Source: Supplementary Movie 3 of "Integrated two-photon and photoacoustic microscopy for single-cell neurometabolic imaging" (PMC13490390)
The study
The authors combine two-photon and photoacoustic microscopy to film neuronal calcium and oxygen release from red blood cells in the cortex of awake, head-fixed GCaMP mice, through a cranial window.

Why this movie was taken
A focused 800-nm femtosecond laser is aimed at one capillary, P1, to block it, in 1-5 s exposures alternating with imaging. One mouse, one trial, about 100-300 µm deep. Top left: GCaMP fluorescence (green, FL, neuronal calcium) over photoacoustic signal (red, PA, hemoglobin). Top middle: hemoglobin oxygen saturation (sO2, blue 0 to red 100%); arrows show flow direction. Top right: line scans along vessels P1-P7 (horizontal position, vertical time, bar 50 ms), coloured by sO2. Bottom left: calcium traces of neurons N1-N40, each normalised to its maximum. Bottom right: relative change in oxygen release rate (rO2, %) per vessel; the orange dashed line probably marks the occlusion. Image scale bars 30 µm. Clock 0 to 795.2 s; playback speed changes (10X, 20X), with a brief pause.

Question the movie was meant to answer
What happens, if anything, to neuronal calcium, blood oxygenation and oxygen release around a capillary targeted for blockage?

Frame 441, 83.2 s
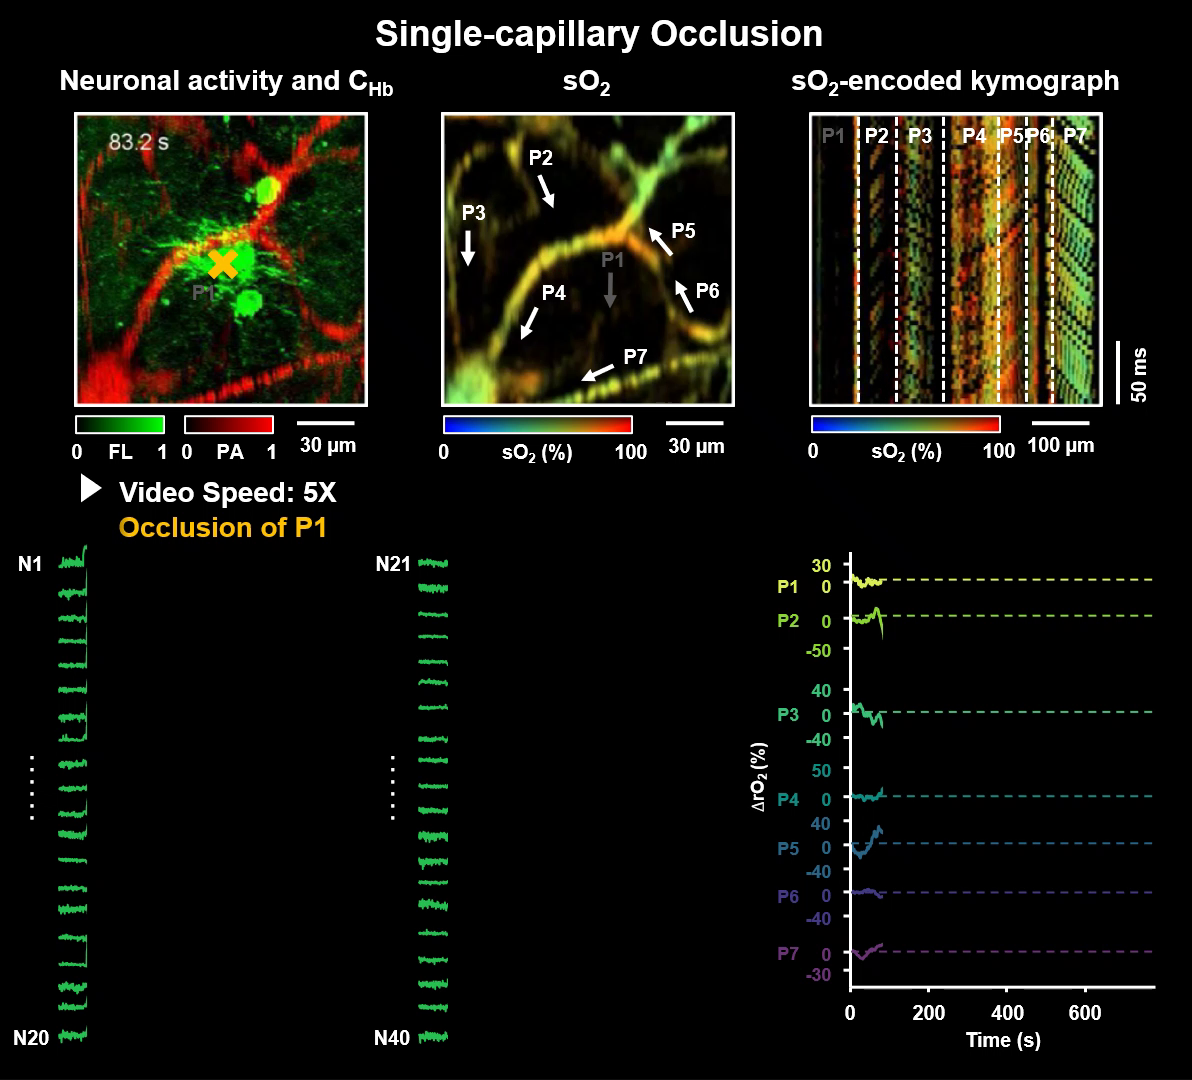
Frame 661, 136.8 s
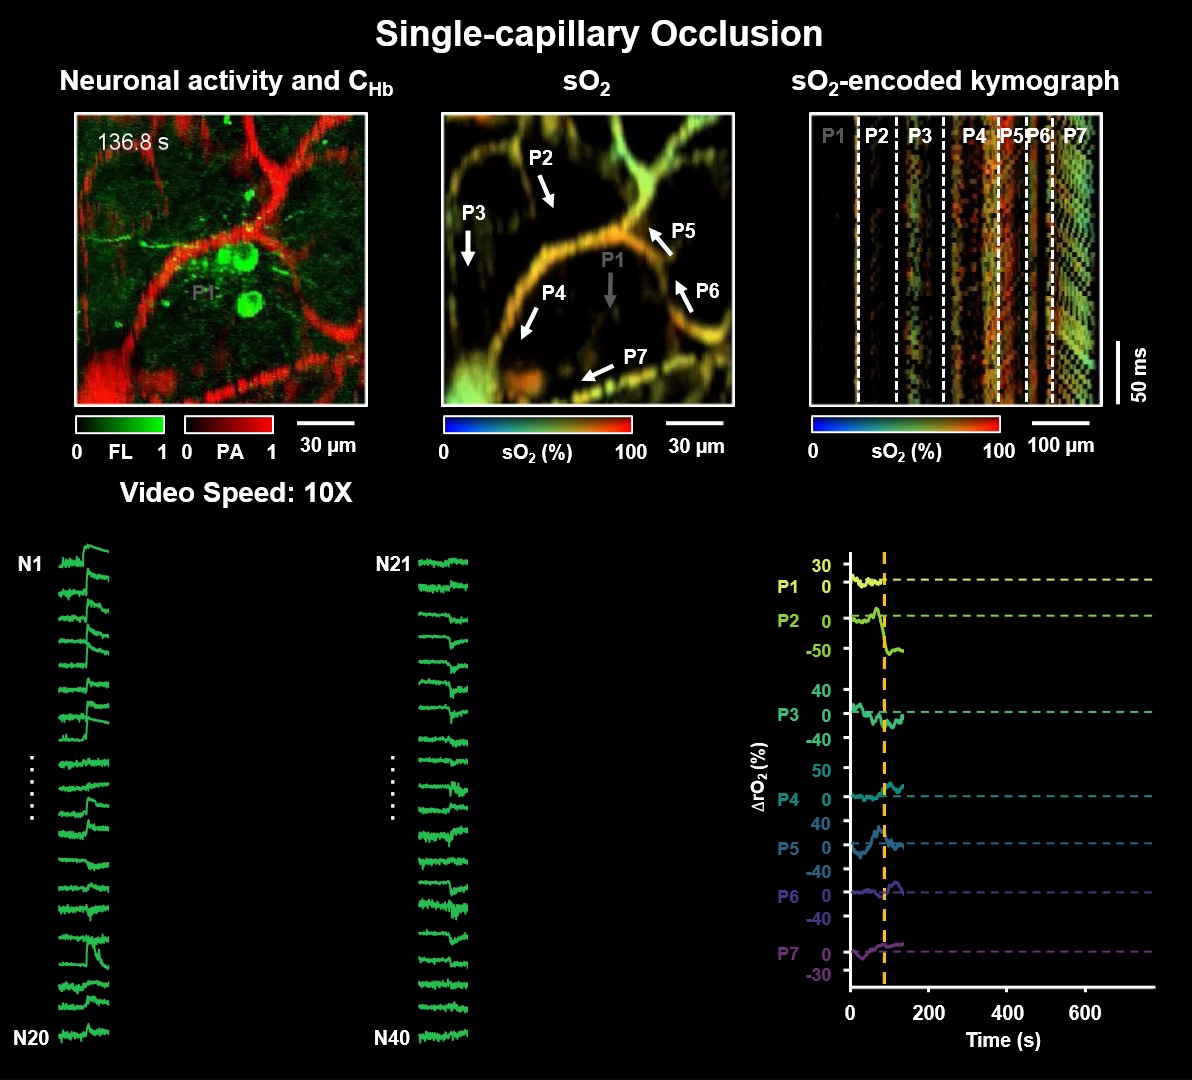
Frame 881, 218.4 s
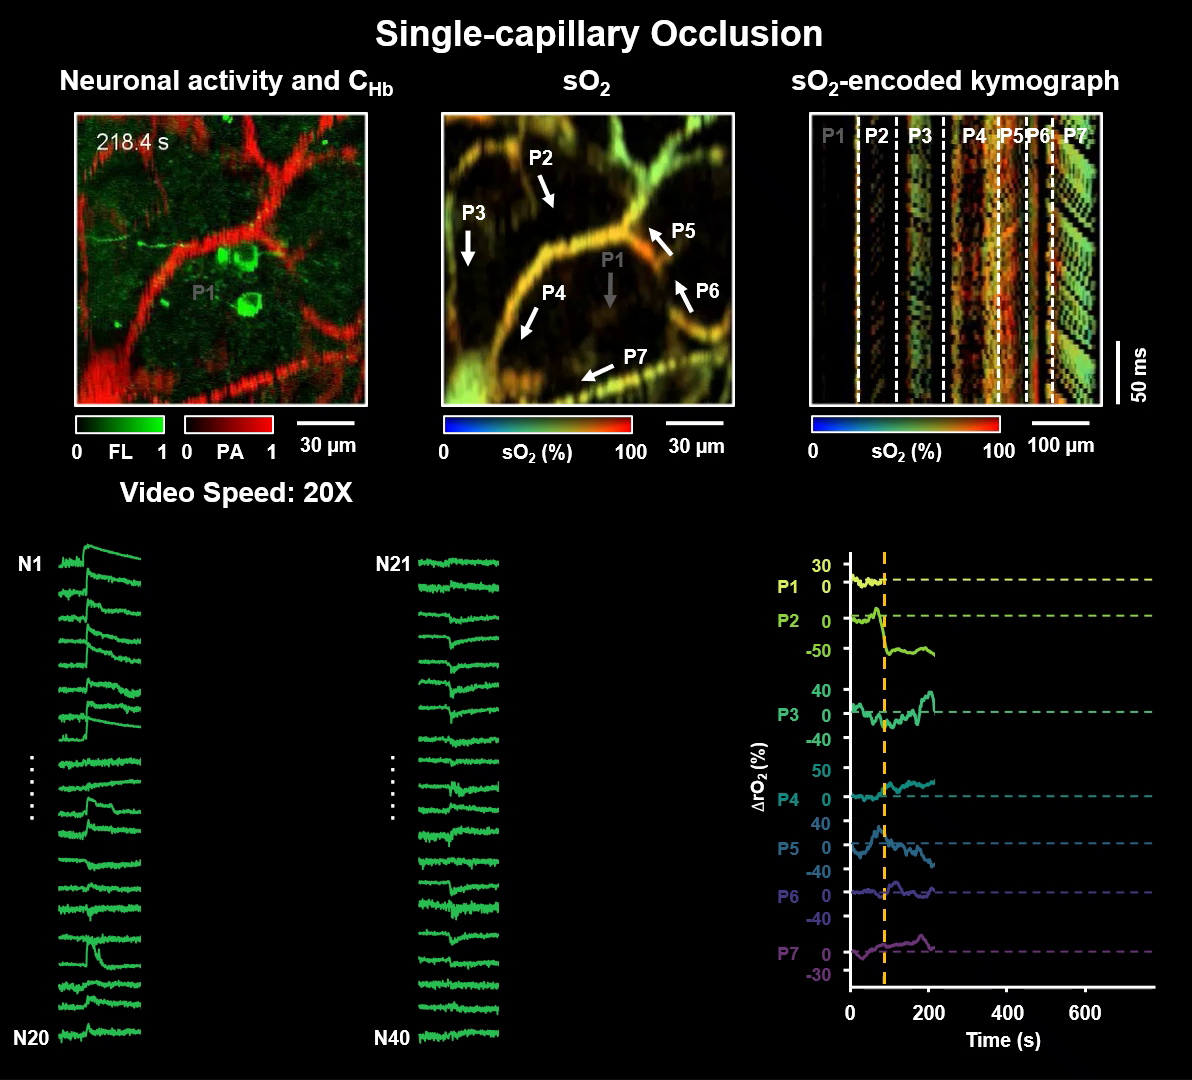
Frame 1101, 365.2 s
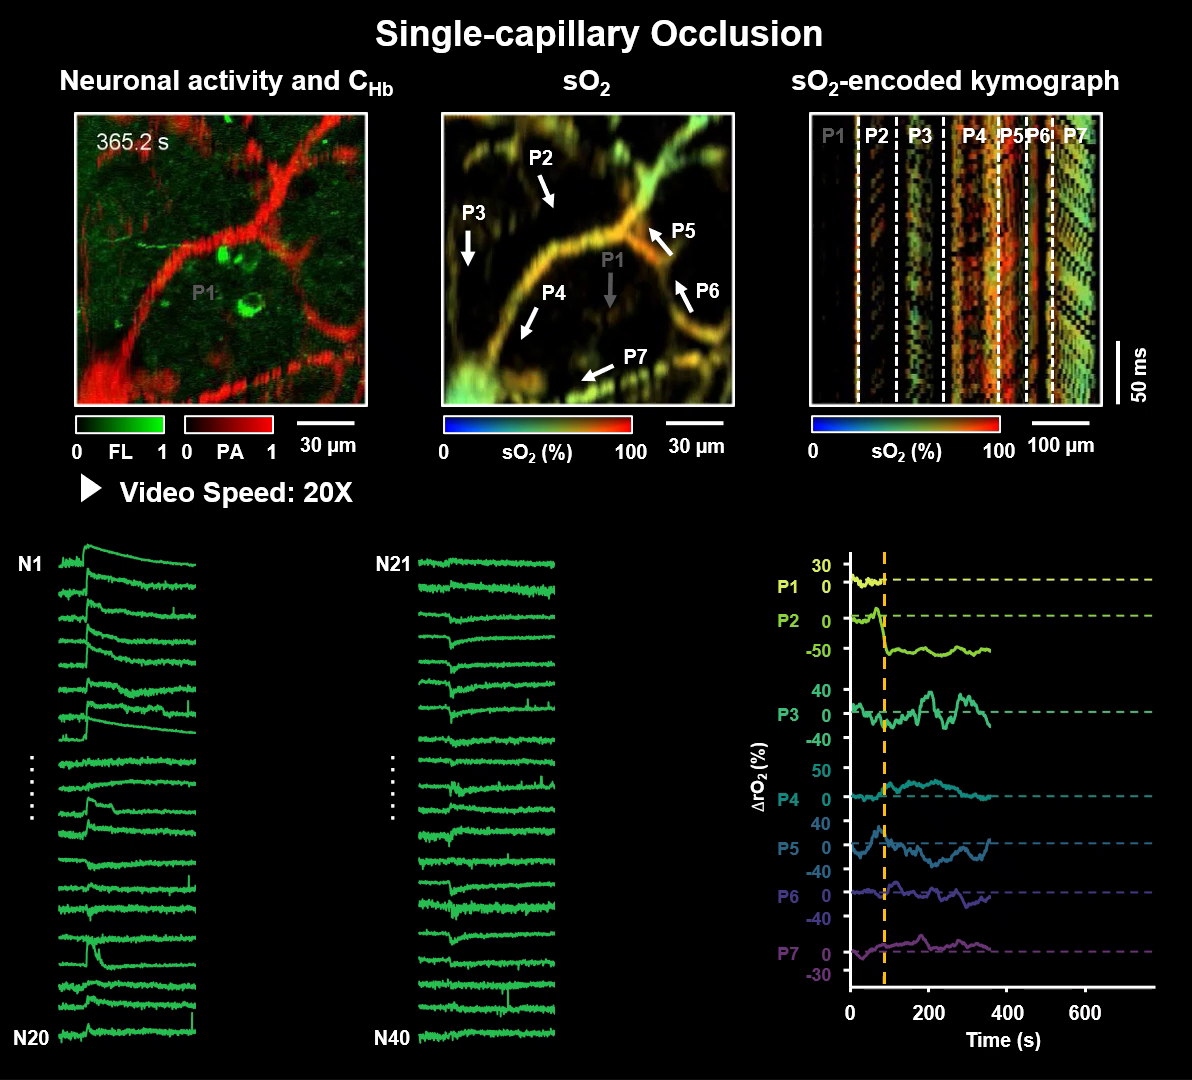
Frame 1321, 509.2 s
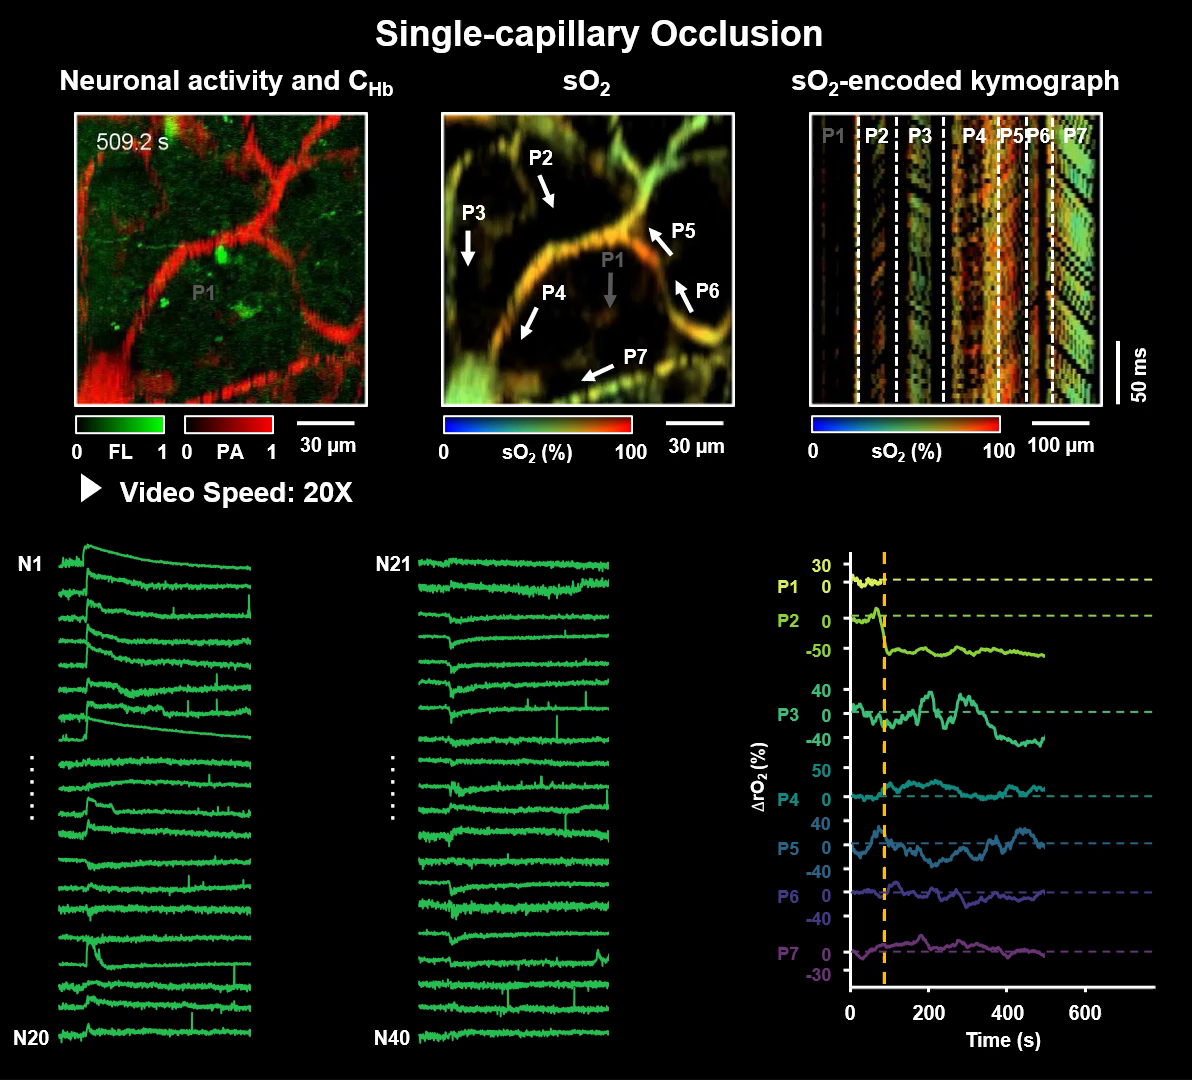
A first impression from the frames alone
A neuron caught in the first burst recovers, stays quiet for about nine minutes, then lights repeatedly and fills completely. Seen: bright at 83.2 s, dim by about 125 s, flaring near 685-692, 771 and 793 s, and filled including its centre at 794-795 s, when the movie ends. One N1-N20 trace (about the 17th) fits this cell: it rises with the burst, decays within about a minute, settles below its earlier level and spikes only near the end. That match is inferred. Known: after excitotoxic calcium loading, neurons can recover and later lose calcium control. Inference: this could be the start of delayed failure in a cell that seemed to escape, or strong normal firing after prolonged suppression.

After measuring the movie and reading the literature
Laser-lit neuron recovers, then lights up again late
One brain cell about 30 micrometres from a laser-blocked capillary lit up at the blast, dimmed within about 35 seconds, stayed dim for nine and a half minutes, then flashed again, and was brightly lit for only the last 2-3 seconds of the film, too short to say whether it was failing or just firing.

What cannot be decided comes first. The film stops 2-3 s into the last event, without a death dye, depth stack or off-vessel laser control, so failing and firing cannot be separated directly. Everything below concerns one cell in one mouse.

The observation holds. A soma over the vessel trunk, about 32 um from the laser cross, goes from dark to saturated when capillary P1 disappears. It stays near-saturated for about 12 s, falls in steps with a rebound at 114 s, and is dark by about 120 s. The other isolated soma lit by the burst was still bright at 298 s, so fast recovery is 1 of 2. The blob that lights at the end lies within about 1 um and has the same area. The 17th trace carries the same landmarks.

From 117 to 685 s nothing passes five baseline standard deviations. That is not evidence of suppression, because the cell was also silent before the burst. Its resting level dips to 0.81 of baseline and later reaches 1.14, within the spread of the field.

Four larger flares follow at 685, 692, 763 and 771 s. All four fall within about 2 s, one of them only to just above threshold. The last event begins after 790.4 s, partly lit at 792.8 s and filled at 794.4 and 795.2 s. Most pixels are then clipped. The 692 s flare also had a bright centre and reversed, and one neuron in Movie 2 fills, by eye, during whisker stimulation without injury. In the normalised trace the last upstroke is roughly 1.4 times the 692 s flare (by eye).

Three of the four flares coincide with flashes in nearby tissue (p = 0.008, four events, optimistic because activity is rising). The 763 s flare does not. Mean activity climbs from about 0.1 to 1.1 tiles per frame, but was 0.75 before the occlusion, so part of this may be recovery. The authors report 1 to 7.4 spikes per 30 s for the population. Their second animal shows other cells lit minutes later, but no relighting cell. Main Fig. 3 could not be opened; its legend was read.

The simplest account is a surviving neuron joining a late rise in local activity. Delayed calcium deregulation, known from cultured neurons, is not excluded, but it needs a persistent high state that this film does not contain. The cause of the first burst is untested; the authors suggest astrocytes. What remains new is the sequence in one cell, not its meaning.

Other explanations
1. Start of delayed calcium failure after overload (about 10%). For: 1 of 1 cell near-saturated for roughly 15 s, flares recur, the last is largest and sustained to the end. Against: dimming to baseline, 4 of 4 earlier flares fall, resting rise within the field's spread, only 2-3 s of plateau. Not excluded.
2. Seizure-like or injury-driven local hyperexcitability (about 15%). For: late co-activation near the lesion in 3 of 4 flares; the paper's population rise. Against: no field recording or sham, one mouse, mean tile rate close to the rate before the occlusion.
3. Movement or focus change producing the signal (about 3%). Shifts of about 2 px occur after 731 s. One of them (731.8 s) coincides with a small supra-threshold reading (49.2); none coincides with the four larger flares or the final event. Outline and position unchanged. Arousal could still drive the late activity.
4. A different cell moved into focus (<2%): centroid within about 1 um, same area; no depth stack exists.
5. Laser light leak: late flares come some 600 s after the last exposure; for the burst, the fluorescence shutter was closed during exposures and the glow outlasts them.

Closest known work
PMC13490390 (opened; source, nearest): same film; late rise in spikes reported for the population. Left as new: the order of events in one identified burst cell (overload, recovery, 9.5 min dim, relighting), as a description only.
PMC9313431 (opened, passages): cultured cortical neurons in 100 uM glutamate show delayed calcium deregulation, stochastic per cell, one example about 30 min after addition. Same idea of load then late rise; differs in being in culture and persistent, which this film cannot show.
PMC4857403 (opened, passages): two-photon calcium imaging in ischaemic mouse cortex, with spreading depolarizations and neuronal calcium increases 1.5-3 h after reperfusion. Late calcium change in vivo; far larger lesion and longer times.
PMC11060715 (abstract opening only): awake calcium imaging for 2 months after photothrombotic stroke.
PMC8421069 (abstract only): simulated single-capillary occlusions; blood flow, no neurons.

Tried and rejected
Centre-to-rim ratio as a failure marker: rejected, clipped at burst and end, and a brief reversible flare also has a bright centre.
Slow resting rise as calcium creep: not specific, within the field's tile spread.
Suppression: not testable, the cell was silent before the burst too.
Motion: one 2 px shift (731.8 s) matches a small reading, none matches the larger flares.
Repeated frames: the 83.2 s plateau is the announced pause (one repeated image), so decay was timed from the clock. Only every third frame was decoded, so events under about 2 s are unresolved and flares between kept frames may be missed.
Co-activity: the first count, with a fixed median, was inflated by bright specks (0.2 to 6.5 tiles) and was replaced by a running median; the second gives a weaker late rise.
Literature: searches for neuronal calcium after single-capillary laser occlusion returned only the source paper as a match; this covers titles and abstracts in PubMed Central only.

